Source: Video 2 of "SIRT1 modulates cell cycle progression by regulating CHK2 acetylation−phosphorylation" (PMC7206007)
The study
The authors use cultured cells and mice to ask how the deacetylase SIRT1 and the checkpoint kinase CHK2 are related, and what loss of SIRT1 does to the cell cycle.

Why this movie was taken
It belongs to the time-lapse imaging used to follow mitotic progression in control and SIRT1-knockdown cells. The methods name a stable HEK293 (human) line expressing histone H2B fused to GFP, so green marks chromatin. The caption does not say whether this video is the control or a knockdown, so the condition is unsure. Single panel, green fluorescence only, 20x objective, 100 ms exposure, on an incubated microscope at 37 °C. The methods give one image every 15 min for 48 h; the printed clock runs from 11:45:59 (round 7 of 97) to 17:45:59 (round 31), that is 6 h. Many file frames are repeats (about 16 distinct). No usable scale bar; the cut-off "0.10 µm" label is unexplained.

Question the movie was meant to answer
How does the labelled chromatin change in shape and position over time, does the cell go through mitosis, and if so, how long does it take and how do the chromosomes behave?

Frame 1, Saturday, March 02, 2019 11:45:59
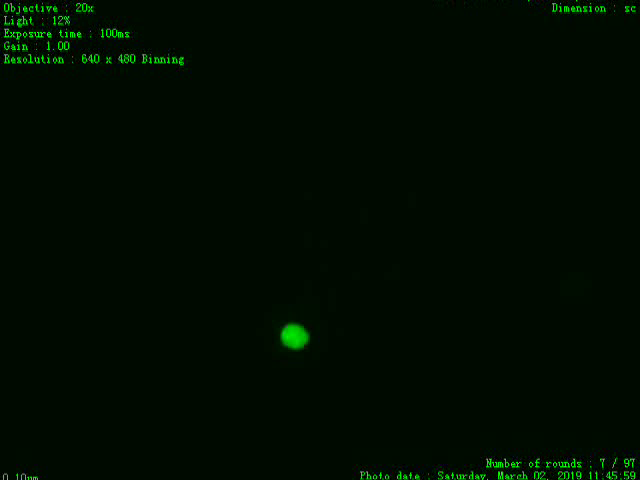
The system is a human HEK293 cell whose nucleosomes carry histone H2B fused to GFP, so the signal reports where the DNA is and how tightly it is packed, while the cytoplasm, membrane and spindle stay invisible. In a normal cycle, chromatin spreads through the nucleus in interphase. At mitotic entry CDK1-cyclin B drives condensation and envelope breakdown, the spindle gathers chromosomes into a metaphase plate, and the spindle checkpoint holds them there until every kinetochore is attached. Sister chromatids then separate, and two nuclei re-form. In human cultured cells this commonly takes about an hour. CHK2 is a kinase best known for relaying DNA damage to the cycle machinery, with reported roles in mitosis too; SIRT1 removes acetyl groups from many proteins. The experiment asks whether losing SIRT1 changes mitotic timing or chromosome behaviour, though this cell could be control or knockdown.

At this moment the cell holds its chromatin in one rounded, slightly oval, fairly uniform mass with a smooth edge, and shows no plate or separating sets. That best fits an intact interphase nucleus, possibly in G2. Early prophase, or a plate seen face-on, cannot be excluded, because the bright signal and low resolution would hide fine condensation.

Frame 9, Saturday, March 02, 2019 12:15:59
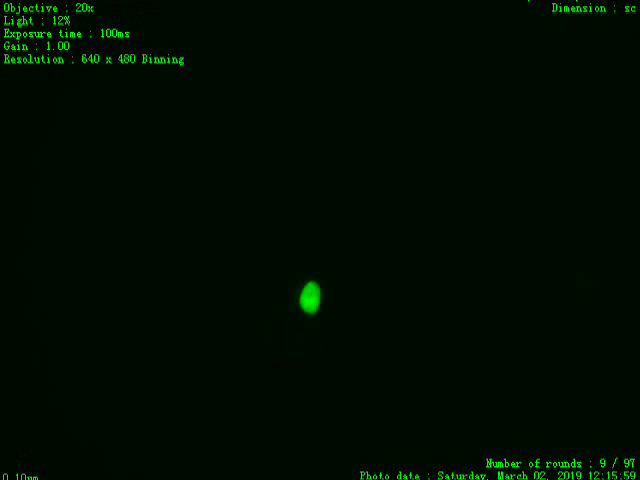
The cell has reshaped its chromatin mass without dividing it. The rounded H2B-GFP body is now an egg-shaped one, about 1.6 times longer than wide, still single and smooth-edged, with a slightly smaller projected area and a somewhat stronger signal. Its total signal has changed by only about 1%, so the same chromatin is simply stacked more deeply. Its volume need not have changed: an intact nucleus that is squeezed by the cytoskeleton, or that turns as a loosely attached cell rolls, would look narrower and brighter because more chromatin lies along the light path. A brighter band across its middle could be a fold or a thicker part.

The alternative is early mitosis, with condensing chromosomes gathering toward a plate. The body still looks broad for a metaphase plate seen edge-on, so I favour interphase or late G2, but 20x imaging cannot settle it.

The chromatin also moved about one and a half nuclear diameters within 30 min. A very faint second object elsewhere in the field did not share most of this shift, so stage movement can explain only a small part of it. HEK293 cells hold weakly to their substrate, so the whole cell probably crawled or rolled. Neither change points to control or knockdown.

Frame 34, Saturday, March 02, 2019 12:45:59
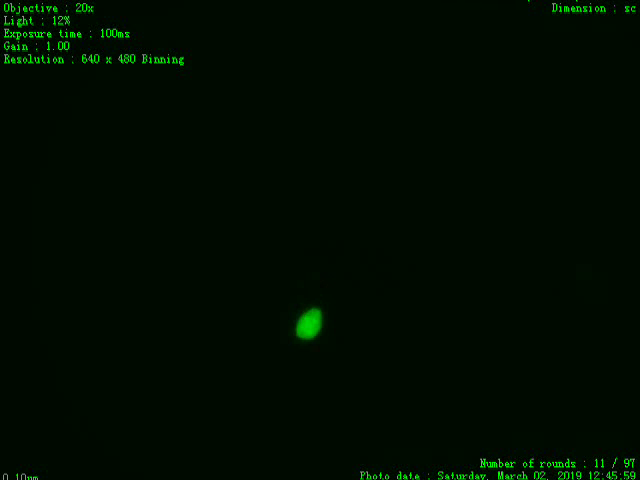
The cell still holds its chromatin in one undivided body, and the change over this half hour runs against steady entry into mitosis. Condensing chromosomes should make the H2B-GFP signal more compact and brighter; instead the body is slightly broader, tapered at one end, and dimmer. That reversal supports the earlier reading of an intact nucleus that is deformed or turned: as it flattens or rolls, less chromatin lies along the light path. A small focus shift could also dim it.

The long axis has swung by roughly 25 to 30 degrees, and the nucleus has moved about three quarters of its length, less than in the previous interval. Cytoskeletal forces on the nucleus, or rolling of the whole cell, probably explain the turn.

An hour has now passed without a clear plate or separated chromatids. A prophase cell at the start would commonly have progressed further, so interphase or G2 is more likely, although a delayed early mitosis remains possible.

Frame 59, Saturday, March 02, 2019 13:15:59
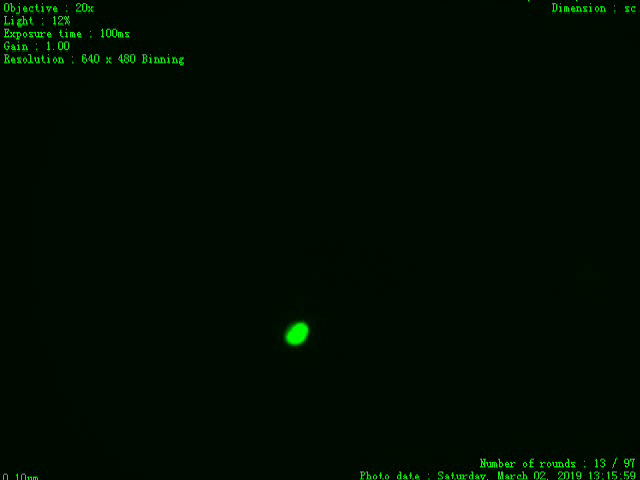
The cell has drawn its chromatin into a smaller, denser-looking body, the first change here that fits entry into mitosis. The H2B-GFP mass has lost its taper, become a short oval with roughly a quarter less projected area, and brightened strongly. CDK1-cyclin B and condensin probably underlie this if the cell is in prophase or prometaphase: chromosomes compact while the cell rounds up, stacking more chromatin along the light path. The signal now looks close to saturated, so individual chromosomes or gaps between them would be hidden.

Rounding or detachment alone could also thicken an intact nucleus and brighten it, as could better focus, and the earlier brightening did reverse. Pyknosis is possible too, although nothing has fragmented. I now lean toward early mitosis, making 12:45 a likely late G2 time point; a lasting compact state would strengthen that. There is still no clear plate or anaphase, and the chromatin has moved only about half its length.

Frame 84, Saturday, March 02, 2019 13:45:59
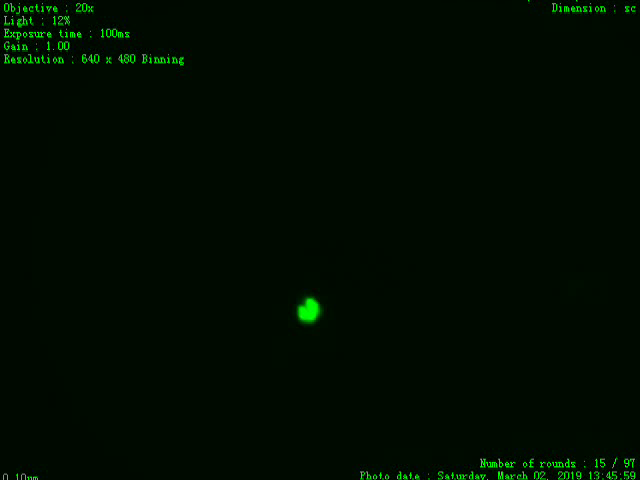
The cell keeps its chromatin compact and has now indented it on one side. This best fits prometaphase, when chromosomes released from the nuclear envelope are arranged around the forming spindle. In other human cells they often form a ring or horseshoe at this stage, with spindle microtubules occupying the clear centre. The H2B-GFP mass is now heart-shaped, with a cleft between two unequal lobes that stay joined at the base. It is as bright as before and similar in area, so the condensed look has lasted 30 min, unlike the earlier brightening that reversed.

The lobes are not separating sister sets: they remain broadly connected, and no plate has been seen. A folded interphase nucleus, pressed in by the centrosome or cytoskeleton, could look the same, and early apoptosis remains possible although nothing has broken off. The chromatin also moved about one body length, probably with the whole cell. If this is prometaphase, alignment into a plate should follow; continued lobing without one would suggest a misshapen nucleus or failed alignment.

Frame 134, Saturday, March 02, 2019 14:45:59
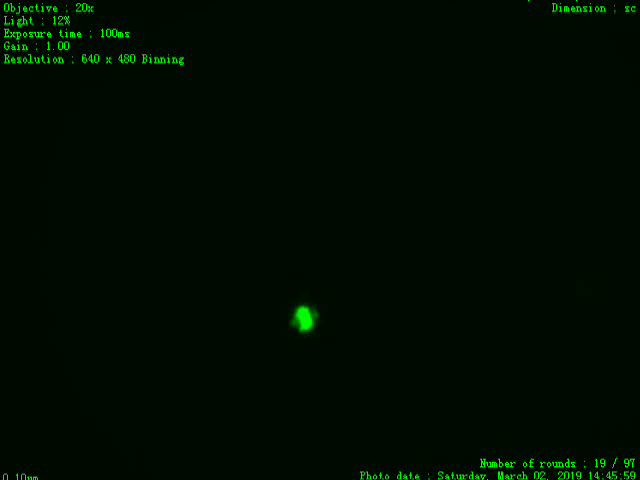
The cell now seems to be building a metaphase plate, with some chromosomes left outside it. By 14:16 its chromatin had closed most of the cleft but was uneven in outline, with a small gap near one end. By 14:45 most of the H2B-GFP forms a dense bar about 1.7 times longer than wide, flanked by dim patches on opposite broad sides. This supports the prometaphase reading of the heart shape and weakens the folded-nucleus alternative.

The patches lie where the spindle poles should be, so they are probably chromosomes that have not congressed. In other human cells, such chromosomes wait near the poles until motors such as CENP-E carry them to the plate, and their unattached kinetochores keep the spindle checkpoint on. The patches are too dim to be separated sister sets, so this is not anaphase.

Compaction has lasted at least 90 min, suggesting slow alignment, though not whether SIRT1 is depleted. Out-of-focus chromatin or early apoptotic fragmentation remains possible.

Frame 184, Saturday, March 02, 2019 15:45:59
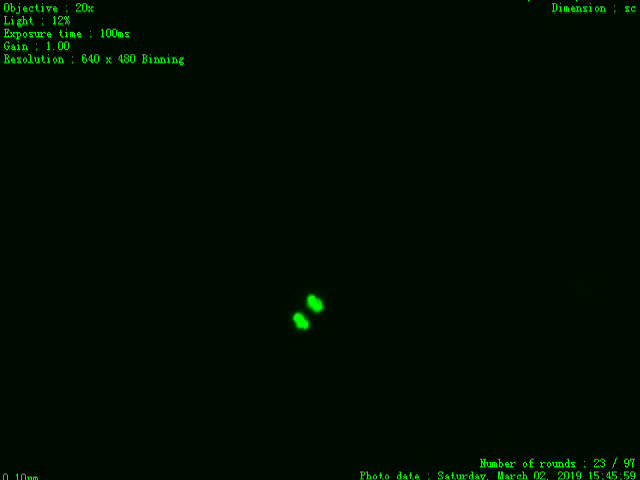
The cell has passed the spindle checkpoint and separated its sister chromatids. By 15:15 the dim patches had gone and all visible H2B-GFP lay in one smooth bar, as expected if the last chromosomes had joined the metaphase plate. Full attachment would then let APC/C trigger loss of securin and cyclin B, and separase cut cohesin. By 15:45 two similar, parallel chromatin sets lie apart along an axis roughly perpendicular to their length, which indicates late anaphase or early telophase. The dark gap shows no bridge or lagging chromosome at this resolution.

The plate turned by about 35 degrees between 14:45 and 15:15. The sister sets then lie about 60 degrees from the 15:15 bar, so the spindle, or the whole rounded cell, probably turned again before or during anaphase.

This outcome makes apoptosis and a folded interphase nucleus very unlikely. Condensation first seen at 13:15 puts roughly 2 to 3 h between entry and separation. That is long: RPE1 cells commonly take about 30 min from rounding to division (PMC4946878), and in the paper's other two recordings an interphase-sized nucleus appears to give separated sets within about an hour. The late-joining chromosomes probably kept the checkpoint on without blocking division. One cell of uncertain condition cannot tie this to SIRT1 loss; imaging stress could contribute. Cytokinesis is invisible with this marker.

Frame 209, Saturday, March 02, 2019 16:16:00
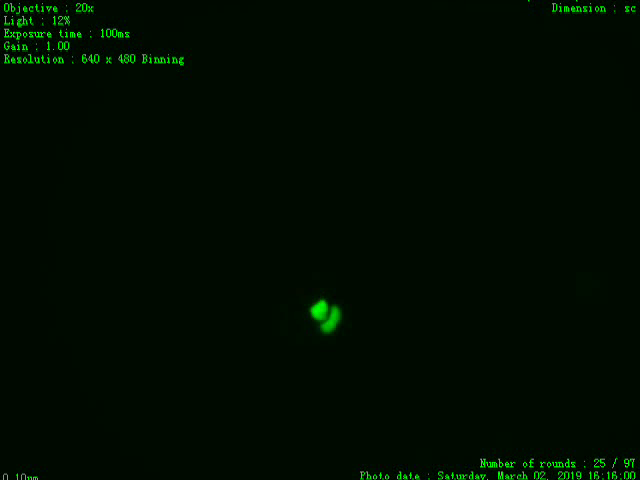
The cell is probably leaving telophase, with its two chromatin sets turning into daughter nuclei. Both H2B-GFP bodies now cover more area and are dimmer, the crescent-shaped one more so, as expected if falling CDK1 activity and active phosphatases let chromosomes decondense inside re-forming nuclear envelopes. Focus or tilt could add to the dimming.

The sets have also come about a third closer, centre to centre, and the line joining them has turned by roughly 90 degrees. Anaphase spindle forces push sisters apart, so this looks like later movement: in other human cells, daughters re-spread and shift against each other while still joined by a midbody. Rolling of a loosely attached pair could also shorten the apparent gap. A failed furrow leaving both nuclei in one cell remains possible, because the membrane is unlabelled.

One nucleus is wedge-shaped and the other curves around it. This probably reflects different viewing angles and does not show unequal segregation. No bridge or stray chromatin is resolved.

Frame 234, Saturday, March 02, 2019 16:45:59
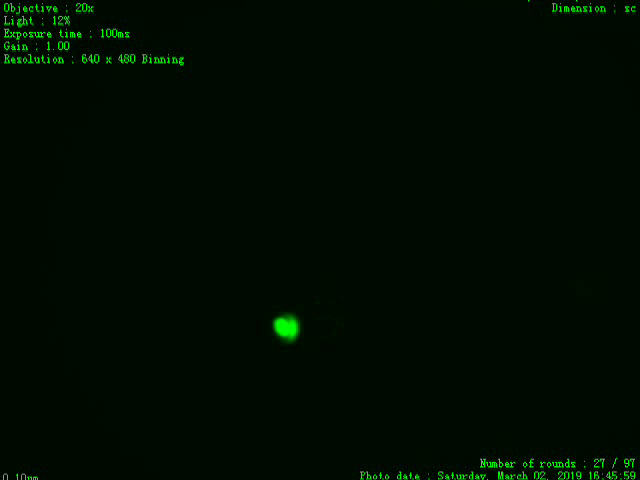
The two daughter nuclei have come to lie against or partly over each other, probably because the pair rolled or tilted as a unit. One H2B-GFP body is a compact oval and the other still curves round its side. A faint notch and seam keep them distinguishable, so this is not evidence that the nuclei fused. The curved one has a blurred outer rim, as expected if it sits at a different height.

Together they now cover less area and look brighter, near saturation. Overlapping chromatin adds up along the light path, so this need not mean recondensation, but it gives no further support to the decondensation I inferred at 16:16.

The pair has moved about one and a half to two nuclear lengths while staying together. This fits weakly attached daughters joined by a midbody, or one binucleate cell after failed or reversed cytokinesis; the unlabelled membrane leaves that open. A very faint second object in the field did not make the same move, so the cells themselves probably travelled. Early apoptotic shrinkage is possible, but no fragments are visible. Later separation and spreading of the nuclei would favour two healthy daughters.

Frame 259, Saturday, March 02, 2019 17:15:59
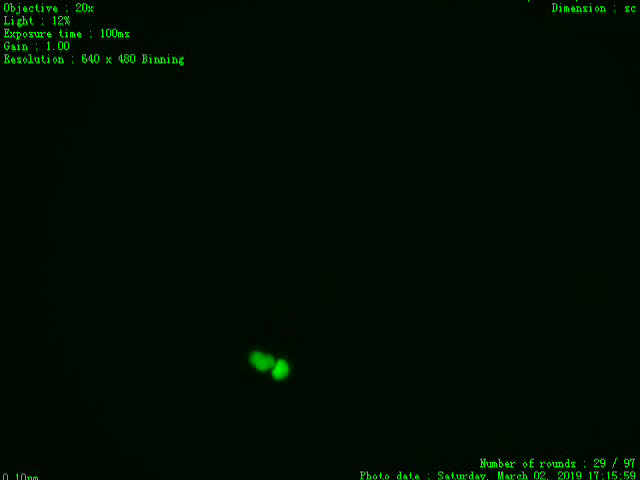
The two daughter nuclei have come out of overlap and now lie side by side, touching at a narrow contact. This supports overlap as the cause of the bright, compact look at 16:45 and weakens fusion or apoptotic shrinkage. Both are dimmer and together cover somewhat more area, so chromatin decondensation in early G1 is again the likely process, helped by flattening as the cells re-spread.

The nuclei differ: one is a compact, brighter oval, the other larger, dimmer and indented into two lobes. The dimmer one may be flatter or further decondensed, and since brightness falls as area grows, the difference need not mean unequal DNA. The lobing could be a fold, perhaps the earlier crescent seen from another angle, or an uneven re-forming envelope. Two separate nuclei there, from missegregation, cannot be excluded, but anaphase showed only two sets.

The pair moved nearly two nuclear lengths while staying together, consistent with a midbody link, though a binucleate cell remains possible.

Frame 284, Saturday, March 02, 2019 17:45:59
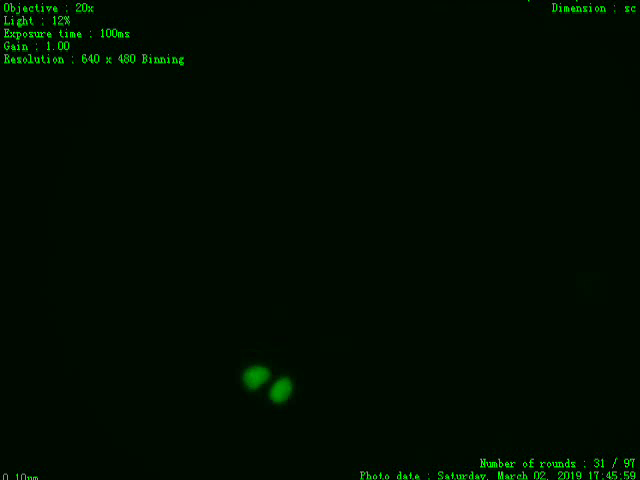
The two daughter nuclei now look like matched early G1 nuclei, which supports successful division. The compact one has caught up: its projected area has grown by roughly half and its H2B-GFP has dimmed to its sister's level. The signal has spread out without being lost. The pair together carry the same total as the single nucleus at 11:45, within about 1%, so bleaching or loss of chromatin does not explain the dimming. Chromatin decondensation, nuclear import and flattening as the cell re-spreads probably act together. The two nuclei hold about 51% and 49% of the total, which fits equal DNA shares but cannot exclude loss or gain of single chromosomes.

The lobed nucleus is now one smooth, blunt wedge, so the 17:15 indentation was probably a transient fold or viewing effect, and two separate nuclei there are less likely. No micronucleus or bridge is resolved.

The sisters have moved about a third farther apart, centre to centre, opening a clear gap. This favours two daughter cells spreading apart over one binucleate cell, though abscission remains invisible. Division was thus completed after a probably prolonged mitosis, but the movie alone cannot reveal whether SIRT1 was depleted.

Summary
The cell packages its DNA on histones, so H2B-GFP follows chromatin through division. The movie holds thirteen images half an hour apart. From 11:45 to 12:45 the chromatin stayed in one smooth body that changed shape and brightness reversibly while its total signal held steady, best read as an interphase, probably G2, nucleus. By 13:15 it was smaller and brighter, and it stayed compact, which fits CDK1-driven condensation. The indented mass at 13:45 suggests prometaphase, with chromosomes arranged around a forming spindle. By 14:45 most chromatin formed a dense plate, with dim patches on both sides that were probably unaligned chromosomes. These patches were gone by 15:15. By 15:45 two similar chromatin sets had separated, so the spindle checkpoint had been satisfied or overcome, and cohesin had presumably been cut. From 16:16 the sets became daughter nuclei. They overlapped at 16:45, probably because the pair rolled, then came apart. By 17:45 two dimmer, well-separated nuclei shared the original total signal about 51 to 49, consistent with equal DNA shares and early G1 chromatin decondensing as the cells re-spread. Envelope, spindle and cytokinesis were never seen.

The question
The movie answers this partly. The cell clearly goes through mitosis: one chromatin mass (11:45) becomes a plate (14:45, 15:15), two sets (15:45) and two nuclei (17:45). Duration is less certain. Entry probably falls between 12:45 and 13:15, and separation between 15:15 and 15:45, giving about 2 to 3 h. Entry is the weaker limit because condensation is inferred from brightness and area; counting only from the indented mass at 13:45 to the intact plate at 15:15 still gives at least 90 min. That is slow beside the roughly 30 min from rounding to division of RPE1 cells (PMC4946878) and beside the paper's other two recordings, where an interphase-sized nucleus appears to give separated sets within about an hour. Some chromosomes probably aligned late, but no bridge, laggard or micronucleus was resolved. The image carries the label "sc", while the other recordings carry "s" and "con". If "con" means control, this cell is from another sample, but "sc" could mean a scrambled control or a combined knockdown. One cell of uncertain condition cannot show what SIRT1 loss does.

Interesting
First, the dim patches at 14:45 vanished by 15:15, and separation followed by 15:45. Late-congressing chromosomes may have kept the checkpoint on and prolonged mitosis. A link to the studied pathway is possible but untested here: SIRT1 deacetylates CHK2 (PMC6430805), and CHK2 depletion has been reported to disturb chromosome alignment and the spindle checkpoint (PMC9293949). I am moderately confident of late alignment, since out-of-focus chromatin could look similar. Confocal imaging each minute with kinetochore and MAD2 markers, plus MPS1 inhibition, would test this.

Second, the plate turned about 35 degrees between 14:45 and 15:15, and the sister sets at 15:45 lay about 60 degrees from it. The spindle may have been rotating while alignment finished; in drug-treated HeLa S3 cells, misaligned chromosomes, spindle rotation and delayed mitosis have been reported together (PMC6320846). Whole-cell rolling could do the same, so confidence is low to moderate. Labelled tubulin and membrane would distinguish them, and disrupting the cortical pulling factors NuMA or LGN would test the cause.

Third, one daughter nucleus stayed smaller and brighter at 17:15 and matched its sister by 17:45. Their total signals already agreed within about 5% at 17:15, so the difference lay in spreading or compaction of chromatin, with no sign of a large DNA imbalance. Sisters may decondense or expand at different rates, though tilt, focus or uneven spreading could explain it (low confidence). Nuclear volumes from z-stacks and a nuclear import reporter, followed across many pairs, would test it.

